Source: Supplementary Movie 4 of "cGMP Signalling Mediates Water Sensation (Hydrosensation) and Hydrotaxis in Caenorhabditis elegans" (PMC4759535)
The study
The authors use behavioural tests, mutants, optogenetics and calcium imaging to ask whether and how adult Caenorhabditis elegans sense the water content of the agar they crawl on.

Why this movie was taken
It is one example of the drop test on a single freely moving adult worm, wild type (strain N2, the label in the frames). A glass micropipette, seen in the first frame, delivers a drop of a few hundred nanolitres in front of a worm crawling forward on an agar plate, so that its nose meets the liquid drop itself. Here the drop is phosphate-buffered saline (PBS, 285 mOsm); companion movies use pure water or a drop already absorbed into the agar. Single panel, greyscale stereomicroscope view with no fluorescent marker. Frame interval and scale are not given, and about half of the frames are repeats. The exact plate type and presence of food are not stated for this movie. The solution is known from the caption, not from the frames.

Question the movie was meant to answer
What does a wild-type worm do when its nose touches a drop of PBS?

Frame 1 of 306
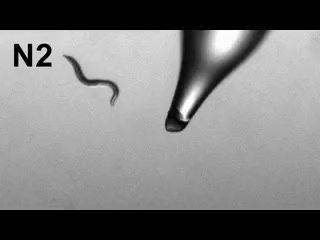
A wild-type adult *C. elegans* is resting on, or crawling over, agar, held to the surface by a thin water film; one still cannot show movement, but its body holds the S-shaped wave of crawling. Known from other work, dorsal and ventral muscles contract alternately to pass this wave along the body, with B-type motor neurons and the AVB and PVC command interneurons driving forward travel, and A-type motor neurons with AVA, AVD and AVE driving reversal. The end nearer the pipette is probably the head: it is paler, as expected where the translucent pharynx replaces the dark, granule-filled intestine, while the far end narrows to a tail-like point.

The nose carries the sensory endings that will meet the drop first. Amphid neurons such as ASH sense high osmolarity and noxious chemicals, others taste salts, and ASH, FLP and OLQ respond to nose touch. A PBS drop therefore offers wetness, salt, osmotic change and the mechanical pull of a liquid surface together, so a response alone will not identify which cue matters.

The worm is still in its pre-stimulus state: the pipette tip is well ahead of it, no drop is evident on the agar, and nothing touches the nose.

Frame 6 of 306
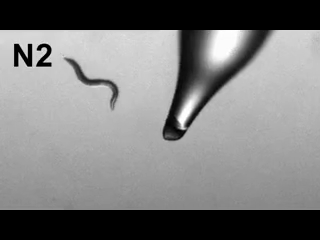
The worm is crawling forward, so the forward circuit is in control before any stimulus. The paler end pushes on by roughly a twentieth of a body length while the pointed end draws up behind it along the same track. This supports the earlier guess that the paler end is the head.

The bends stay almost fixed on the agar while the body slides through them, so the wave is passing from head to tail about as fast as the worm advances. Such low slip is typical of crawling, because the groove under the worm and the surface film resist sideways movement and let the bends push it forward. AVB and the B-type motor neurons are probably active here, with the reversal neurons quiet, though the movie records no neural activity.

The pipette is being moved but stays clear of the worm and has left no visible drop. Steady forward travel is therefore the baseline for judging any response.

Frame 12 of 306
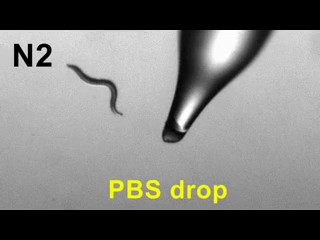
The worm is still crawling forward, and its head is now starting the next bend of the wave. The nose sweeps smoothly from one side of the track to the other, so the neck begins to curve the opposite way while the tail follows by roughly a tenth of a body length. One set of head and neck muscles, dorsal or ventral, must be shortening as the opposing set relaxes; the view does not show which is which. From other work, head motor neurons such as SMD, RMD and SMB shape these swings, and B-type motor neurons sense the bend in front and help pass it backward.

The swing carries the nose toward the pipette side, but this is what an ordinary undulation would do, so it is not evidence of attraction or of humidity sensing. The caption announces the PBS drop, yet no liquid is visible on the agar or touching the nose, so this remains baseline locomotion.

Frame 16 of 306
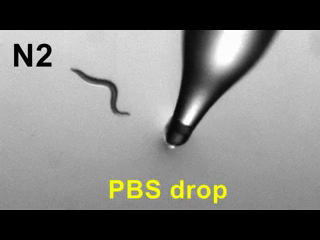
The worm is still crawling forward as the pipette tip meets the agar and PBS appears to start coming out, and its advance slows at about that moment. The glass end becomes rounded, as if liquid were gathering there, and shading then spreads over the agar around it, as expected if the tip dents the surface; a wetting meniscus could add to it.

The nose is still nearly half a body length from the tip, so its sensory endings have not met the liquid. The head advances by about a tenth of a body length, and the bend behind it sharpens as the neck muscles complete the swing begun earlier. The tail, however, covers less than half as much ground in the second half of the interval as in the first.

Tip contact could jolt the agar. In other work, plate taps excite the touch receptor neurons (ALM, AVM, PLM) and can trigger reversal or slowing. This worm does not back up, but the slowing fits a weak response to such a jolt. It could equally be chance, because worms also vary their speed spontaneously, so the pipette has to stay on the list of causes for any later change.

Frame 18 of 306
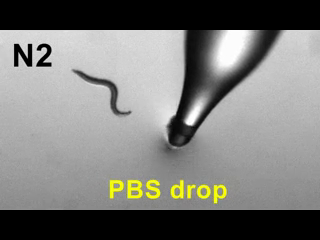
The worm is still crawling forward, but slowly, and is deepening its head bend before the PBS reaches it. The nose curls further to the same side as in the last swing while the tail draws forward by less than a fiftieth of a body length, so most of the visible change comes from neck and head muscles shortening on the inside of the bend. The curve behind stays in place on the agar with no reversal, so the wave is still travelling from head to tail, at the reduced pace that set in when the tip reached the agar.

This curl angles the nose slightly away from the pipette tip, but that is probably the continuing undulation rather than avoidance: the swing began earlier, and a gap of more than a third of a body length still separates nose and liquid. At the tip the dark bulge has spread up one side of the glass, which supports PBS emerging there, though no free drop has been left on the agar. Humidity or odour from the liquid could reach the worm through the air, but nothing here requires it.

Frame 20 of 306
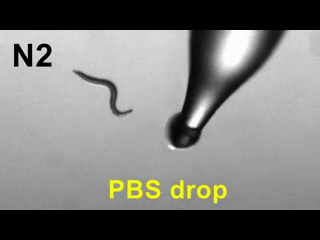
The worm is still edging forward at its reduced pace, and the PBS has swollen into a rounded drop around the glass tip without touching the animal. Nose and tail both move ahead by roughly a fiftieth of a body length or less, and the bend behind the neck stays in place on the agar, so the head-to-tail wave continues slowly. The nose keeps lifting toward the same side, which fits neck muscles finishing the swing already under way.

The shading on the agar has vanished, so it was probably the surface dented by the tip, now relieved. The drop sits where the tip was pressing, so it probably already wets the agar and bridges it to the glass, though a view from above cannot separate that from a drop hanging on the tip.

Release of the tip could also jolt the worm. It does not reverse, but its forward pace stays well below that before the tip touched, so a mild effect of the pipette cannot be dismissed. Its nose remains more than a third of a body length from the liquid, so contact sensing has not been tested.

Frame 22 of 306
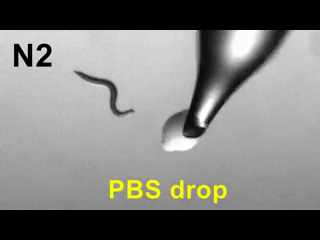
The worm is creeping forward as the glass starts to leave the PBS drop on the agar ahead of it, so the stimulus is now in place but not yet sensed by contact. The liquid shows as a low, sharp-edged dome, with the tip still in or over it. Its edge lies close to where the rounded bulge already stood, so the drop had probably wetted the agar before this and spreads only slightly as the glass lifts. About a third of a body length of agar separates its near edge from the nose.

The nose advances by only about a fortieth of a body length along its existing heading, and its very tip now bends slightly back toward the side where the drop lies. This is probably the head muscles starting the opposite swing, due at this point in the undulation, rather than orientation toward water.

The tail gains little more than a hundredth of a body length, so the slowing that began at tip contact is continuing. There is no backing. The forward circuit therefore probably still holds but is driving the body more weakly; vibration or moist air from the drop could contribute, as could a spontaneous lull.

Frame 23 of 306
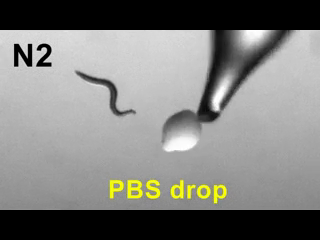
The worm is still inching forward, and the PBS now sits ahead of it as a nearly free-standing drop. The glass has pulled back to the drop's edge, and the drop keeps its outline on the agar, so wetting of the surface holds the liquid there while the tip draws away. A thin link to the glass may remain.

Nose and tail each advance by no more than about a fiftieth of a body length, and the body bends stay in place on the agar. The nose tip dips a little further toward the drop's side, which fits the new head swing I suggested earlier: the head muscles on that side are probably shortening. It is too small to count as steering.

Withdrawing the glass gives another possible jolt. No reversal follows, but the worm was already slow before the glass moved off, so one short step cannot show whether withdrawal slows it further. About a third of a body length of agar still separates the nose from the liquid, so its sensory endings have not been tested by contact.

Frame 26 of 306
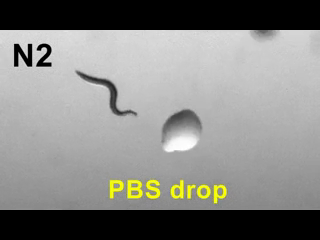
The worm has almost stopped advancing while its head swings further toward the drop's side, and the PBS now stands alone on the agar as the test stimulus. The nose moves ahead and sideways by about a twentieth of a body length, but the tail hardly shifts and the body bends stay both in place on the agar and at the same points along the body. The wave behind the head has therefore nearly stalled. The small change left is probably head muscle shortening on the drop side, as in an ordinary undulation.

The pipette has left, and the drop keeps nearly the same outline, so any remaining link to the glass has broken and liquid is neither spreading nor soaking in noticeably. Losing the glass also removes it as an obstacle or touch cue when the nose arrives.

The worm does not back up as the glass leaves. Its slowing began when the tip reached the agar, so a mild response to vibration is plausible, though a spontaneous lull would look the same. About a third of a body length of agar still separates nose and liquid, so contact sensing has not begun.

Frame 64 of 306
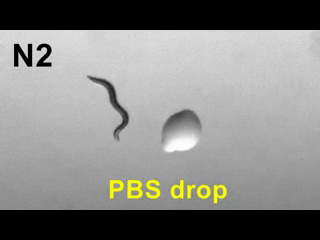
The worm stops advancing, swings its head sharply toward the drop's side and past it, then resumes forward crawling on a new heading without having touched the PBS. For about the first half of the interval the tail stays put and the body bends hold fixed positions along the body, so the travelling wave itself has halted while the head alone keeps bending. The nose swings away from the drop and the bend behind the neck flattens slightly. The tail does not move backward, so this is a pause rather than a reversal. From about frame 45 the tail advances by about a seventh of a body length and the bends pass tailward again, although it is slowing once more at the end.

The stop completes a slowing that began when the pipette tip met the agar, so a delayed response to that disturbance is a reasonable candidate. A spontaneous pause and reorientation, or airborne humidity, would also fit; the movie cannot separate them. The nose is now curling back toward the drop's side, but nearly half a body length of agar separates them, so contact sensing remains untested.

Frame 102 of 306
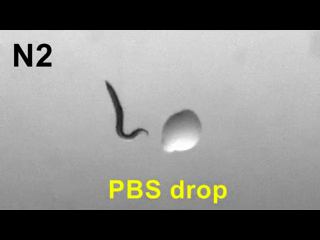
The worm has turned sharply toward the PBS and is now crawling almost straight at it, still without contact. The nose swings round first while the tail barely moves. The body then feeds through a bend of roughly a right angle behind the head, and the tail speeds up, advancing by about a fifth of a body length. No backing is visible, so the forward circuit probably stays in control while strong, one-sided neck contraction changes the heading. In other work, SMD and RIV motor neurons support such steep bends; this one falls short of an omega turn, because the head never nears the tail.

The nose is already starting the opposite bend, so the undulation continues, although the rear body has straightened and shifted sideways rather than keeping exactly to its old track.

Water vapour could have guided this turn, but one approach may equally be chance. About a sixth of a body length now separates the nose from the liquid, with no sign of avoidance at this range.

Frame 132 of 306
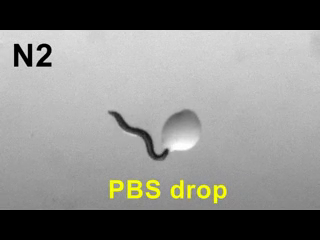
The worm has made its first contact with the PBS, so the nose's sensory endings are now being tested. It did not run straight in: the head swung away and passed along the drop's flank, then the next swing curled back and brought the nose to the drop's edge. Meanwhile the tail advanced by about a third of a body length and the bends passed backward, with no pause or backing. This alternation suggests ordinary head undulation produced the contact, which weakens the idea that vapour steered the worm directly in.

The slender nose tip now disappears at the liquid's margin, where it has probably entered the meniscus. Surface tension may be pulling on it, adding force to salt, osmotic and wetness cues, so ASH, FLP, OLQ and salt-sensing neurons could all be stimulated. The pale midline that showed in the head is probably the pharynx, confirming which end leads.

No reversal is visible yet, but contact is too recent to call this acceptance.

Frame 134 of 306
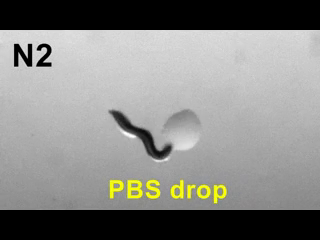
The drop has joined the water film around the worm, and capillary suction has probably drawn PBS along the body almost at once, so the stimulus is no longer confined to the nose. The worm looks about a third to a half wider from neck to near the tail, with bright menisci along its flanks, while the drop keeps most of its footprint but loses much of its shading, as if it had drained and flattened with its edge pinned. The widening is probably a thicker liquid sleeve bending the light: real swelling would be slower, and 285 mOsm PBS gives little reason for it.

Body-wall touch neurons, and perhaps the phasmid neurons near the tail, may now meet liquid or its pull along with the amphids, making any later response harder to assign to the nose.

The nose edges forward by about a twentieth of a body length and the tail barely moves. The worm shows no reversal yet, but the interval is too short to rule one out.

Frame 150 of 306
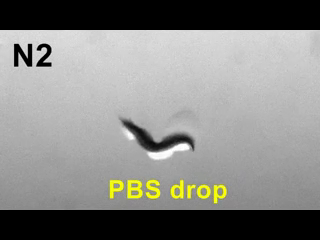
The worm carries on forward through the PBS with no reversal: this is its first clear response to contact, and so far it is tolerance. The head crosses the part of the drop's footprint nearest the body, then curls the opposite way and reaches the footprint's margin, while the tail advances by roughly an eighth of a body length. The tail creeps at first and regains its approach pace from about frame 141, but it had begun to slow just before the nose touched. A brief slowing caused by the liquid is therefore possible but not shown. The head wave keeps running, so the curl is probably the next undulation rather than withdrawal.

PBS continues draining toward the animal. The drop fades first beside the head, leaving a faint far rim, while menisci grow within the body's bends. This capillary flow is more gradual than I implied earlier, though some liquid probably also enters the agar.

Salt, wetness and surface pull together did not drive a visible AVA-type reversal. That does not mean the worm failed to sense them. PBS at 285 mOsm is close to the 0.28 Osm buffer used as the control in osmotic-avoidance tests (PMC10050701), so osmotic drive to ASH is probably weak, or its signal is overridden by the forward circuit.

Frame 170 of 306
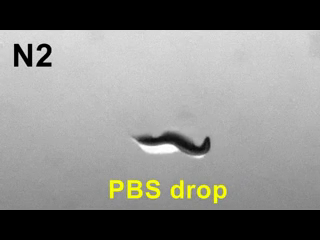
The worm keeps crawling forward with PBS clinging to it and still does not reverse, which strengthens the reading of tolerance. The head extends beyond the drop's old footprint, then the neck bends steeply the other way, hooking the nose back toward the side where the drop lay, while the tail advances by about a quarter of a body length. Bends keep passing tailward, so the hook is probably the next head swing, though deep enough to begin a turn. It resembles the sharp bend before contact, so it need not be a response to PBS.

The mid-body bends now drift tailward over the agar by roughly a tenth of a body length as the rear flattens, indicating more slip than during dry crawling. The thicker liquid layer probably weakens the body's sideways grip.

The drop has faded to a smudge, and the menisci along the rear body have merged into one long pool. Capillarity therefore keeps PBS around the animal as it moves, prolonging exposure of the body wall, although some liquid has probably soaked into the agar.

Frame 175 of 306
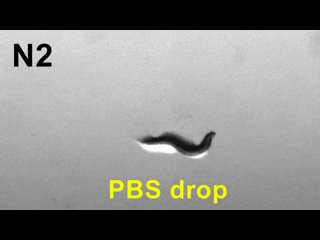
The worm releases its steep neck hook and keeps crawling forward, so the hook was probably a deep head swing rather than the start of an omega turn or withdrawal. The nose extends by about a tenth of a body length as the hook opens, and its tip then bends the opposite way. Head muscles on the formerly stretched side are probably beginning to shorten, as expected when SMD- and RMD-type motor neurons alternate. The tail follows by roughly a twentieth of a body length, with no backing.

The neck bend stays nearly in place while more of the body feeds through it, and the mid-body crest drifts tailward only slightly. Grip is therefore still good enough for forward travel despite the liquid sleeve.

PBS remains with the animal: the rear pool shortens a little as the tail draws up, while the meniscus outside the neck bend lengthens. Capillarity probably redistributes liquid as the bends change, and the forward circuit still appears to prevail during this prolonged wetting.

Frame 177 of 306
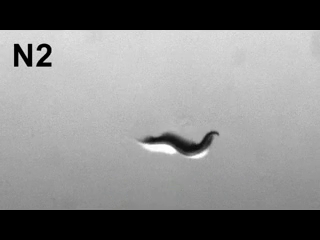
The worm is starting its next head swing while still crawling forward, which bears out the earlier reading that the opening neck hook was part of the undulation. The nose tip now curls over to the opposite side from the neck bend, advancing by roughly a twentieth of a body length, so head muscles on that side are probably shortening while the neck behind keeps its older curve. Two opposite bends lying one behind the other are what a wave started at the head and passed tailward should produce.

The tail draws forward slightly and the mid-body crest stays almost in place, so the body slides through its bends with little slip and no backing. The meniscus outside the neck bend thickens a little while the rear pool's tail-side edge draws up with the tail. PBS is therefore still carried along, and this sustained wetting has not visibly interrupted the forward circuit, although such a short step adds only modest support for tolerance.

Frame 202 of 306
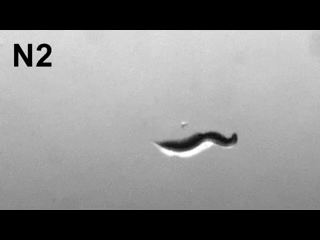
The worm completes one head swing and starts the next while still crawling forward in its PBS sleeve, so the head rhythm continues without a reversal. The nose sweeps across the track away from the old drop site, extends more slowly, then hooks sharply back toward it, as expected if opposing head and neck muscles keep alternating. The tail advances by about a fifth of a body length.

The bend behind the head stays nearly in place, but the mid-body bend drifts tailward by roughly a tenth of a body length and the rear curve flattens. The bends run back along the body almost twice as fast as the tail moves forward, so slip is clear, and it is greater toward the rear, probably because more liquid there loosens the body's sideways grip.

The rear and neck menisci join along one flank, as the body's changing curves probably let capillarity redistribute PBS; oblique lighting may hide liquid on the other flank. At the drop site the smudge shrinks to a small sharp mark, perhaps residual liquid or a pipette dent. Most of the drop has now gone to the worm or into the agar.

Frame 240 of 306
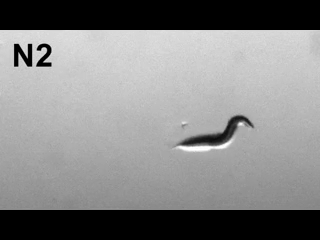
The worm makes a steep head turn toward the drop's side and then swings out of it, still crawling forward in its PBS sleeve. The nose rises slowly until the head stands at about a right angle to the body, then swings over to the opposite side about twice as fast and extends, as expected when the opposing head and neck muscles take over. The tail advances by about a fifth of a body length, but unevenly: it creeps while the head is hooked, at less than half the pace reached soon after wetting, and quickens as the head swings out. Forward drive therefore weakens during the hook without giving way to reversal, and the body still feeds through a neck bend that stays nearly fixed.

The mid-body crest flattens until the rear is almost straight, so the wave is weakening or slipping where most liquid remains, either because the sleeve reduces sideways grip or because bending weakens while the head holds its hook. The rear pool thins while liquid lengthens around the neck bend and gathers inside the new head bend, fitting capillary redistribution.

Such a turn could reflect PBS exposure, but similar steep bends, and slowing with them, preceded contact.

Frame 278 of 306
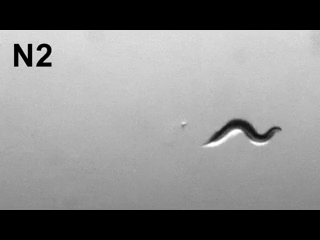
The worm re-forms a full crawling wave and travels on past the drop site, still without reversing. Its head first deepens into a steep hook away from the drop's side, then opens outward, and the nose curls over to the opposite side, starting the next bend. Opposing head and neck muscles are therefore still alternating, and the deep hook again ends as an ordinary swing rather than an omega turn or withdrawal.

The tail advances by about three-tenths of a body length, faster than during the previous hook. The crest behind the neck stays almost in place as the body slides through it and the straight rear takes up the curve, so grip is good and slip low.

The liquid sleeve is thinning: the extra dark width it gave the body has fallen to less than half of its peak, and the bright meniscus along one flank is also smaller. Liquid is probably left in the track, soaked into the agar or evaporating. A thinner sleeve would help grip return, although the end of the slow head turn could also restore the rear wave. Continued forward travel makes a delayed avoidance reversal less likely.

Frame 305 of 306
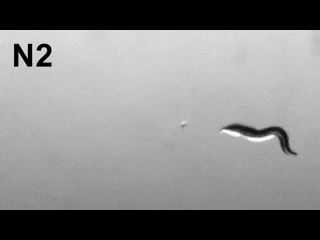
The worm ends the movie still crawling forward, with its head turned into a new bend, a thin remnant of its PBS sleeve and no reversal since contact. The nose curls over until the head lies at nearly a right angle to the mid-body, then extends along that line. Finally its tip flicks the opposite way, so the opposing head muscles are probably taking over, as in the earlier hooks.

The tail advances by about a fifth of a body length and the body feeds through the new neck bend, which stays nearly in place. The older bends behind it flatten and shift slightly, so the rear wave weakens or slips a little again. The body now looks little wider than when dry over much of its length, with a narrower bright meniscus on one flank. Reduced grip is therefore a less convincing cause here than weaker bending during a deep head turn.

For this worm, touching PBS, and then being wetted by it, did not trigger visible avoidance. One trial cannot show whether it sensed the wetness, or separate that cue from salt, osmolarity or touch; the pure-water and absorbed-drop tests are needed for comparison.

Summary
A crawling worm moves by alternating dorsal and ventral muscle contraction, passing bends from head to tail while the agar's grip turns them into thrust. From other work, AVB and B-type motor neurons drive this forward state, and nose sensory neurons such as ASH can switch it to AVA-driven reversal. No neural activity is recorded here, and times are frame numbers because the interval is not given.

The worm crawled forward with little slip until the pipette tip met the agar at about frame 14. It then slowed while the PBS drop swelled and was left (14–26) and stood still, without backing, for about 18 frames (26–44). It turned away and crawled on, stalled again (about 60–76), then turned steeply toward the drop (64–102). An ordinary head swing brought the nose to the liquid at about frame 132. By frame 134 PBS was drawn along the body, probably by capillarity, and the drop faded over frames 134–170. The worm kept crawling inside this liquid sleeve, which thinned over time, with deep head hooks and variable rear slip, beyond the drop site to frame 305.

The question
This wild-type worm did not reverse when its nose touched PBS; it continued forward across the drop's footprint and away with liquid clinging to it. The movie answers this clearly for one animal: frame 132 shows contact, 134–150 the wetting and continued advance, and 170–305 no delayed reversal. The tail crept around contact, but that slowing began just before the touch and ended by about frame 145, so it is not clearly a response.

The companion movies help. A worm meeting a pure-water drop also took on a liquid sleeve and kept forward at first, then reversed roughly 50 frames after contact; the PBS worm was followed for over 170, although equal recording rates are assumed. A worm crossing PBS absorbed into agar also kept forward. Touch, surface pull and a wet sleeve, shared by both drops, were therefore not enough to cause reversal here, which points toward osmolarity or ions. With one animal per condition this is only a pointer. The nose was tested alone very briefly, and lack of avoidance does not show that the worm failed to sense wetness. Repeated trials, and drops that vary salt and osmolarity separately, are needed.

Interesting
First, the worm took up much of the visible drop as a sleeve that travelled with it (134–305), so wetting by a small drop can be a prolonged, whole-body stimulus. The sleeve's extra dark outline shrank to about a third of its peak by the end. I am fairly sure of the transfer and the thinning, less sure how much entered the agar or evaporated; dyed PBS and side-view imaging could measure both.

Second, the rear wave flattened or slipped at times after wetting (150–240, slightly at 278–305) but recovered between (240–278). The clearest slip came while the sleeve was thick, which fits reduced sideways grip, but slow, deep head turns may also weaken the wave. Confidence is moderate for the slip, low for its cause. Tracking curvature and slip across drop volumes and viscosities would help.

Third, the worm slowed as the pipette touched the agar, stopped, turned away, then turned steeply toward the untouched drop (14–102). The timing suggests a response to vibration, but a second stall came with no pipette present, and the absorbed-PBS worm showed no obvious stop during delivery, so spontaneous pausing is as likely. My confidence in any guidance by vapour is low. Many approaches to real, sealed and sham drops, in wild-type and touch or sensory mutants, would test these ideas.

